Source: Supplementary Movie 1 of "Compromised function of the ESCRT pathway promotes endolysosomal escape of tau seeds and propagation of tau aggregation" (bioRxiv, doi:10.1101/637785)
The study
The authors use CRISPR interference (gene knockdown) in human HEK293T cells to look for cell pathways that affect how tau fibrils added from outside influence the cells' own tau.

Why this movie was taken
It is the control for a matching movie of cells with CHMP6, an ESCRT-III component, knocked down. Cells here carry a non-targeting control guide RNA. Green is tau.K18(LM)-Clover2, a fluorescent tau fragment made by the cells; it is diffuse when soluble and forms compact bright spots when aggregated. Red is Alexa Fluor 555 on recombinant tau fibrils added to the medium. Single panel, live widefield or confocal mode not stated (InCell 6000), one image every 20 min; the printed clock runs from 00:00 to 22:20 h. No scale bar.

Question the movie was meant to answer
Over about a day, where do the added fibrils go, does the cells' own tau signal change, and when does each happen?

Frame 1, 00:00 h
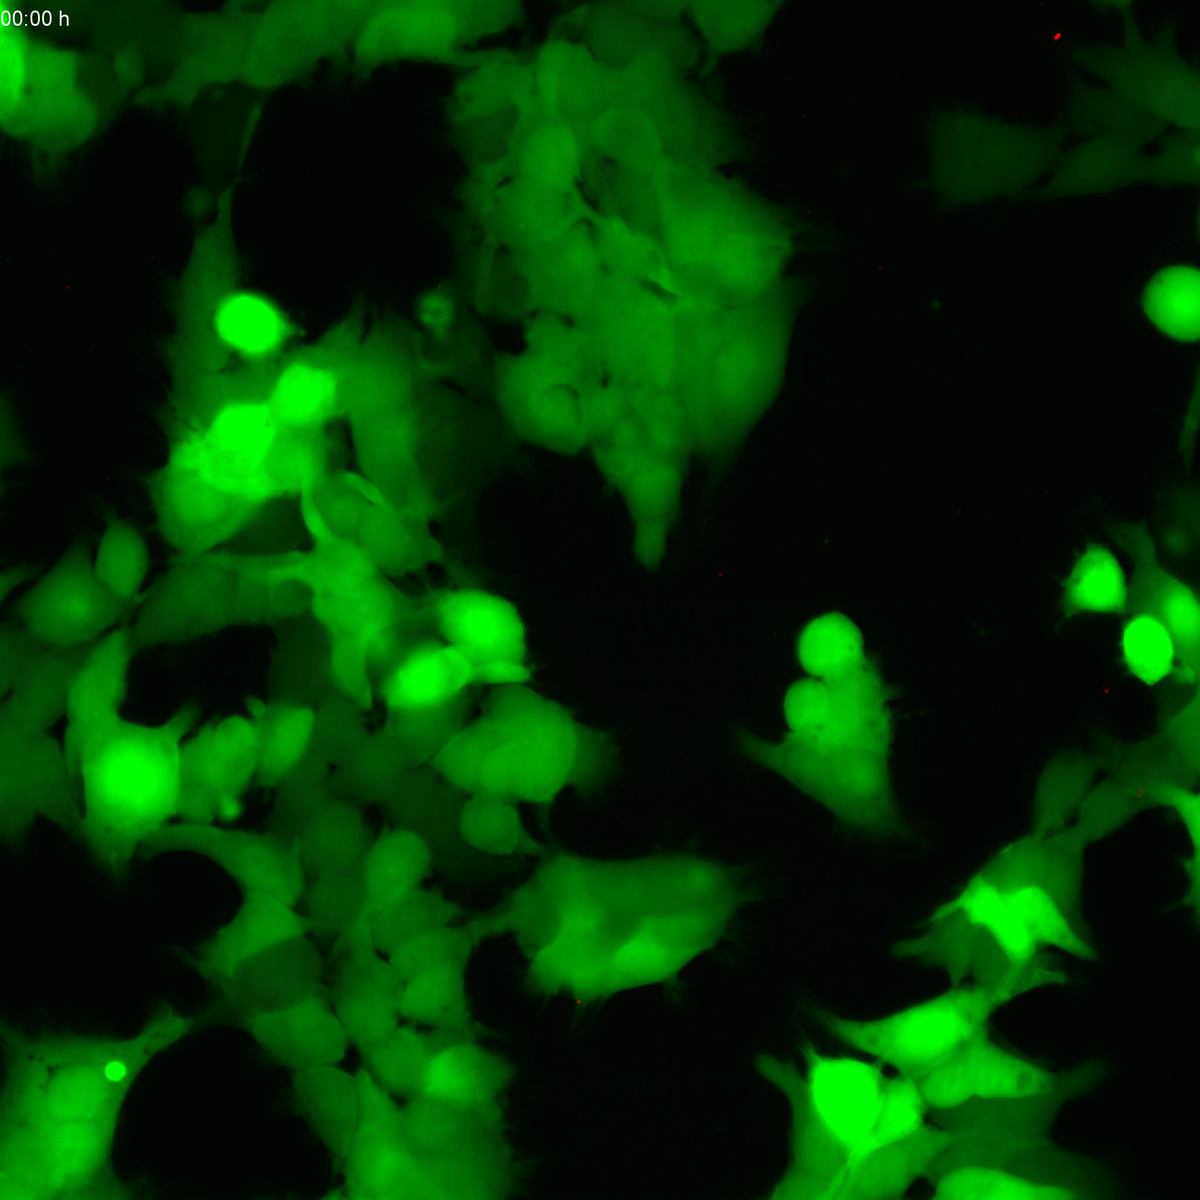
These HEK293T cells make a tau repeat-domain fragment, tau.K18(LM)-Clover2, that can report seeded aggregation. Its LM mutations are known to favour aggregation, but in such lines the fragment generally stays soluble until a fibril templates it. From other work, added tau fibrils bind cell-surface heparan sulfate proteoglycans, are endocytosed and pass toward lysosomes. To reach cytosolic tau, a seed must cross the endolysosomal membrane, so membrane integrity and ESCRT-III repair probably help set how often seeding succeeds. This control shows how cells with an intact pathway handle fibrils.

At the start, the cells' tau is overwhelmingly soluble: Clover2 fills cell bodies and thin protrusions smoothly, leaving only small dark gaps that are probably vesicles or vacuoles. Brightness differs greatly between neighbours, probably through unequal expression, and rounding also thickens some cells, so a bright whole cell is not evidence of aggregation. One compact, round bright spot at the edge of a lower-left cluster could be a pre-existing inclusion, a bleb or a small cell fragment.

Fibril uptake has barely registered. The few Alexa 555 specks lie mostly in cell-free areas, with a faint one over a cell at right; most fibrils may still be dispersed, too small to resolve or out of focus.

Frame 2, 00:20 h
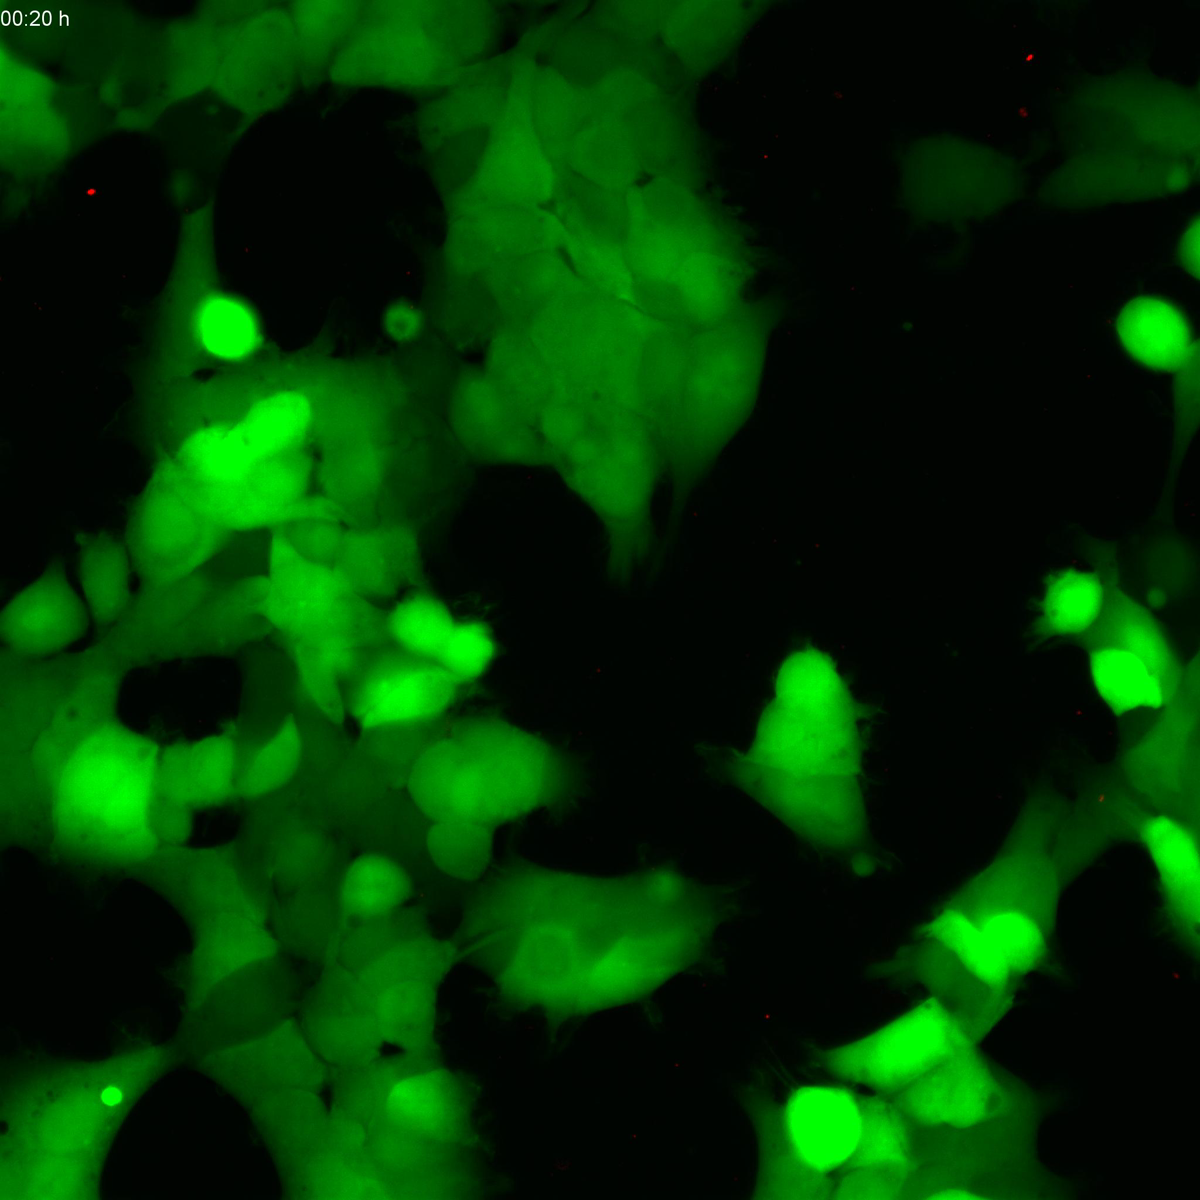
The cells mainly reshape and re-attach, and their tau stays soluble. In the small isolated cluster, the two rounded cells flatten against their neighbours and extend fine protrusions. Elsewhere, near the lower right, a very bright spread cell draws in and rounds up. A bright rounded cell left of centre now appears as two touching round lobes, possibly a division, though 20 minutes between frames cannot exclude neighbours shifting. Clover2 remains smooth through these changes, so its local brightening probably reflects thicker cells rather than aggregation. The whole field also shifts together, which is not migration.

The round spot at the lower-left cluster persists almost unchanged. That weakens the transient-bleb explanation, and because it was present from the start, it cannot be counted as newly seeded here.

Slightly more fibril specks are visible, still mostly between cells. At least two keep their place once the common shift is allowed for, probably stuck to the substrate. Fibrils may be settling, but nothing yet demonstrates uptake.

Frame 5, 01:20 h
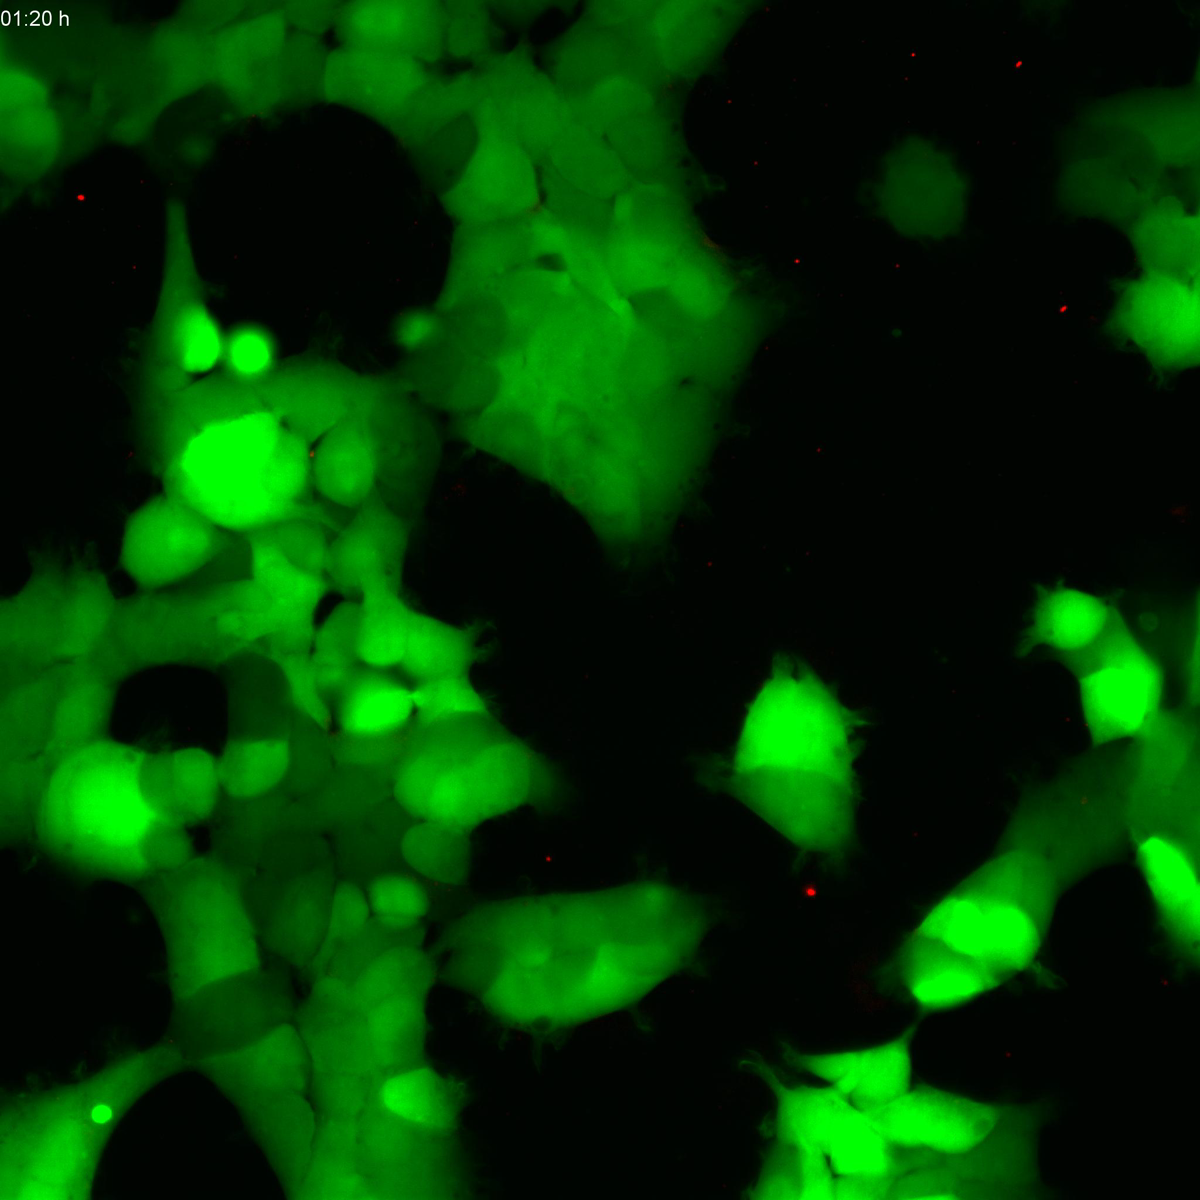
The cells are proliferating, and their tau fragment stays soluble as they divide. The very bright cell that had rounded up near the lower right splits into two lobes and then re-spreads, so that earlier rounding was probably mitotic. Its elongated neighbour also resolves into two round cells, which then move apart into separate clusters with a thin strand between them, either an intercellular bridge or a retraction fibre. Rounded cells at the right edge and upper left similarly become pairs. The earlier doublet left of centre flattens, which strengthens the division reading. Both daughters inherit smooth Clover2, with no new foci.

Fibrils keep settling. A speck in the gap at upper right appears early and then holds its place, so it is probably stuck to the substrate; a larger one appears below the isolated cluster only at the end. The faint speck over a cell at right remains there after an hour, fitting binding or uptake, which these images cannot separate. The pre-existing round spot persists.

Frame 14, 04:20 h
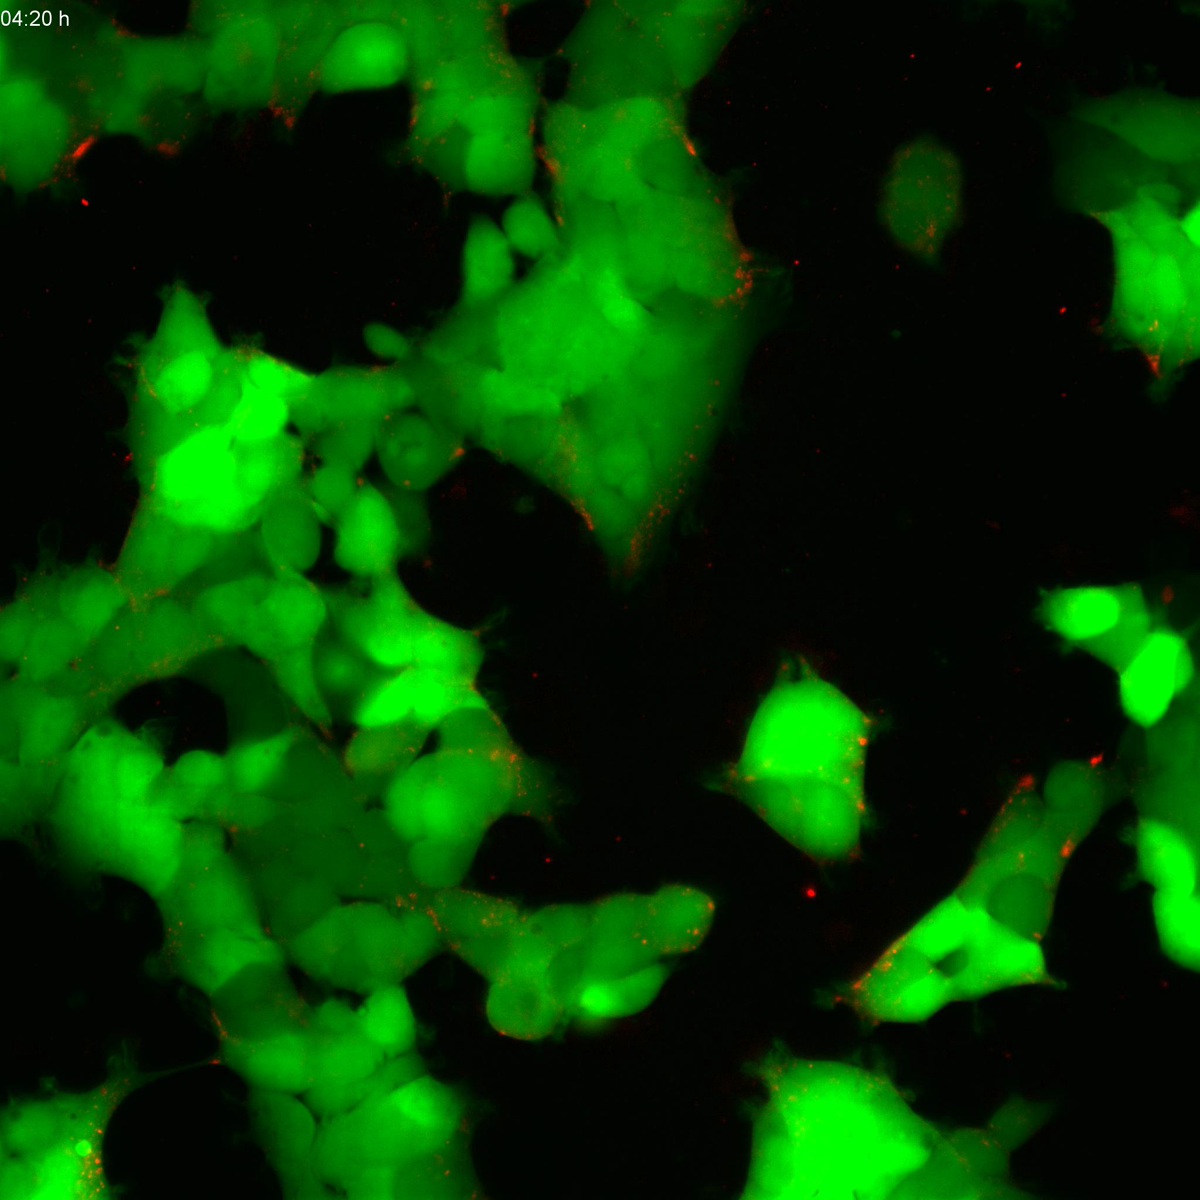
The cells are now capturing fibrils, while their own tau stays soluble. Alexa 555 puncta first gather along cell margins at about 02:00 to 02:40 h, then become plain on most clusters by 04:00 h. They concentrate at free edges and protrusion bases, where exposed membrane probably offers the most heparan sulfate, although bright Clover2 and cell thickness may hide puncta in cluster interiors. Several substrate-bound specks in the gaps have not moved, so the cells are probably collecting mainly dispersed fibrils from the medium. Puncta also lie over cell bodies, including the dim solitary cell at upper right, which fits early endocytosis, but surface binding remains possible.

Clover2 shows no clear new foci, even in fibril-decorated cells, so capture precedes any visible seeding. The pre-existing round spot moves with its cluster and now has fibrils nearby, but it preceded them. Growth continues: the very bright rounded cell beside the left-hand gap gives way to spread lobes between 02:40 and 03:20 h, probably a division.

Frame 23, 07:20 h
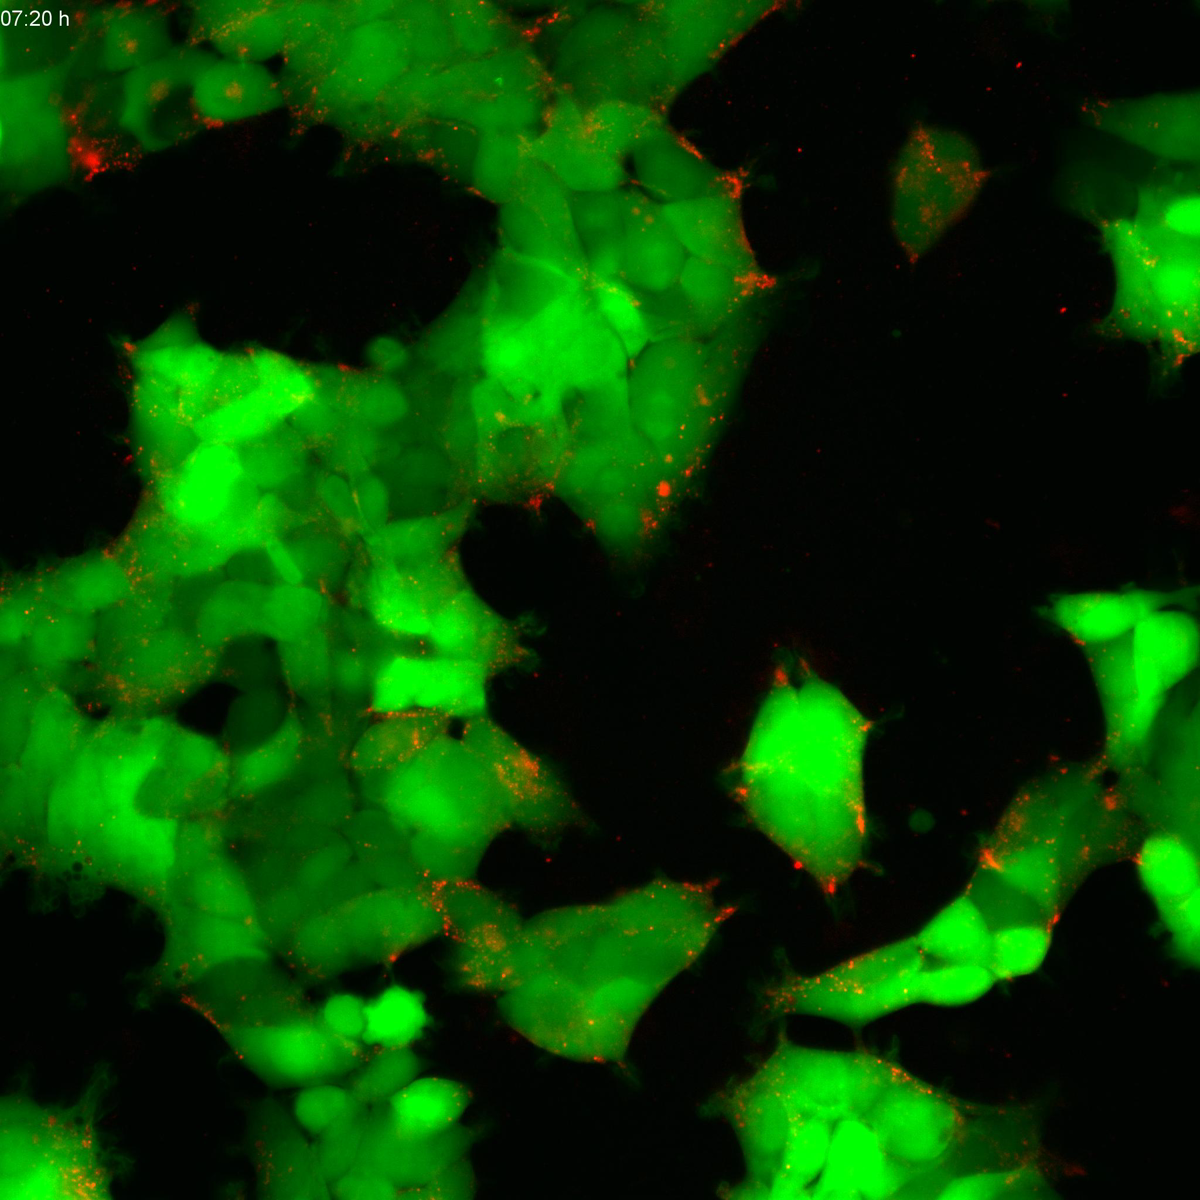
The cells are accumulating fibrils, and some now gather them into tight groups, consistent with binding giving way to endocytosis and trafficking. At the right margin of the central-left sheet, one cell's sparse puncta become a compact patch from about 05:20 h and brighten through 07:20 h; a similar group forms in the cell at the base of the lower clump. These are probably endosomes and lysosomes collecting near the nucleus, although folded surface membrane cannot be excluded. Cell edges and contacts keep gaining signal too, so capture continues. The large speck below the isolated cluster, fixed in place since 01:20 h, moves onto the cluster's margin between 06:00 and 06:20 h and stays there, so cells can probably also pick up substrate-bound fibrils.

Soluble tau still dominates, but one upper-sheet cell now holds a candidate aggregate: a short, sharp Clover2 streak appears at 06:20 h, then turns and brightens through 07:20 h with no more Alexa 555 than its surroundings. It follows widespread capture by a little over two hours, so escape into cytosol may already have begun there, though a membrane fold is possible. Spots over cells at upper left coincide with Alexa 555 and are not convincing. The pre-existing round spot shrinks, fades and can no longer be distinguished by about 06:20 to 06:40 h, weakening the stable-inclusion reading.

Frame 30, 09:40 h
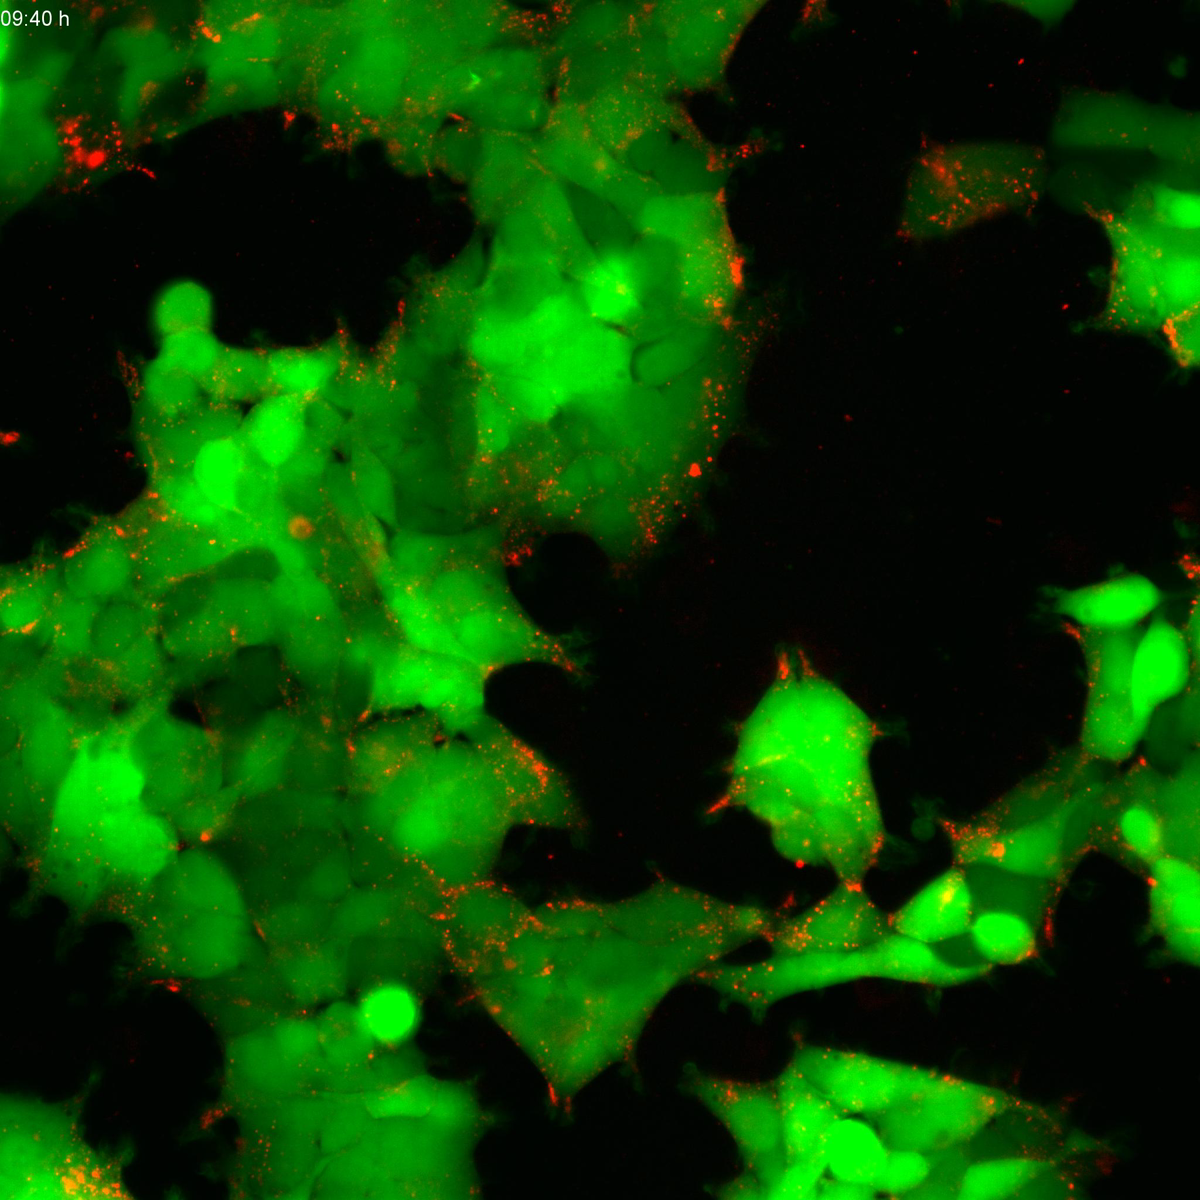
The cells keep loading with fibrils while remaining largely soluble for tau, so capture is widespread and any seeding rare. Alexa 555 puncta multiply across cell bodies in the central sheet, lower clump and spreading chain, as well as on protrusions, consistent with continuing endocytosis alongside surface binding. The lower clump meets the chain by about 08:40 h, and the isolated cluster reaches it by 09:40 h. Fibrils mark these contacts, probably held on the joining membranes.

The large speck stays on the isolated cluster's margin and shifts with it, so the cells probably hold it, whether on the surface or inside.

The Clover2 streak in the upper sheet, seen since 06:20 h, persists in every image. It bends, turns and becomes branched by 09:20 h, when it stands out from its cytoplasm nearly twice as strongly as at 07:20 h, with only patchy Alexa 555. Steady brightening in one moving structure fits an aggregate recruiting soluble reporter better than a passing fold, though one cell cannot settle it. A bright patch in the chain overlaps fibrils and is more ambiguous. Growth continues: near the bottom, a bright cell rounds up, becomes a pair at 08:00 h and re-spreads, probably a division.

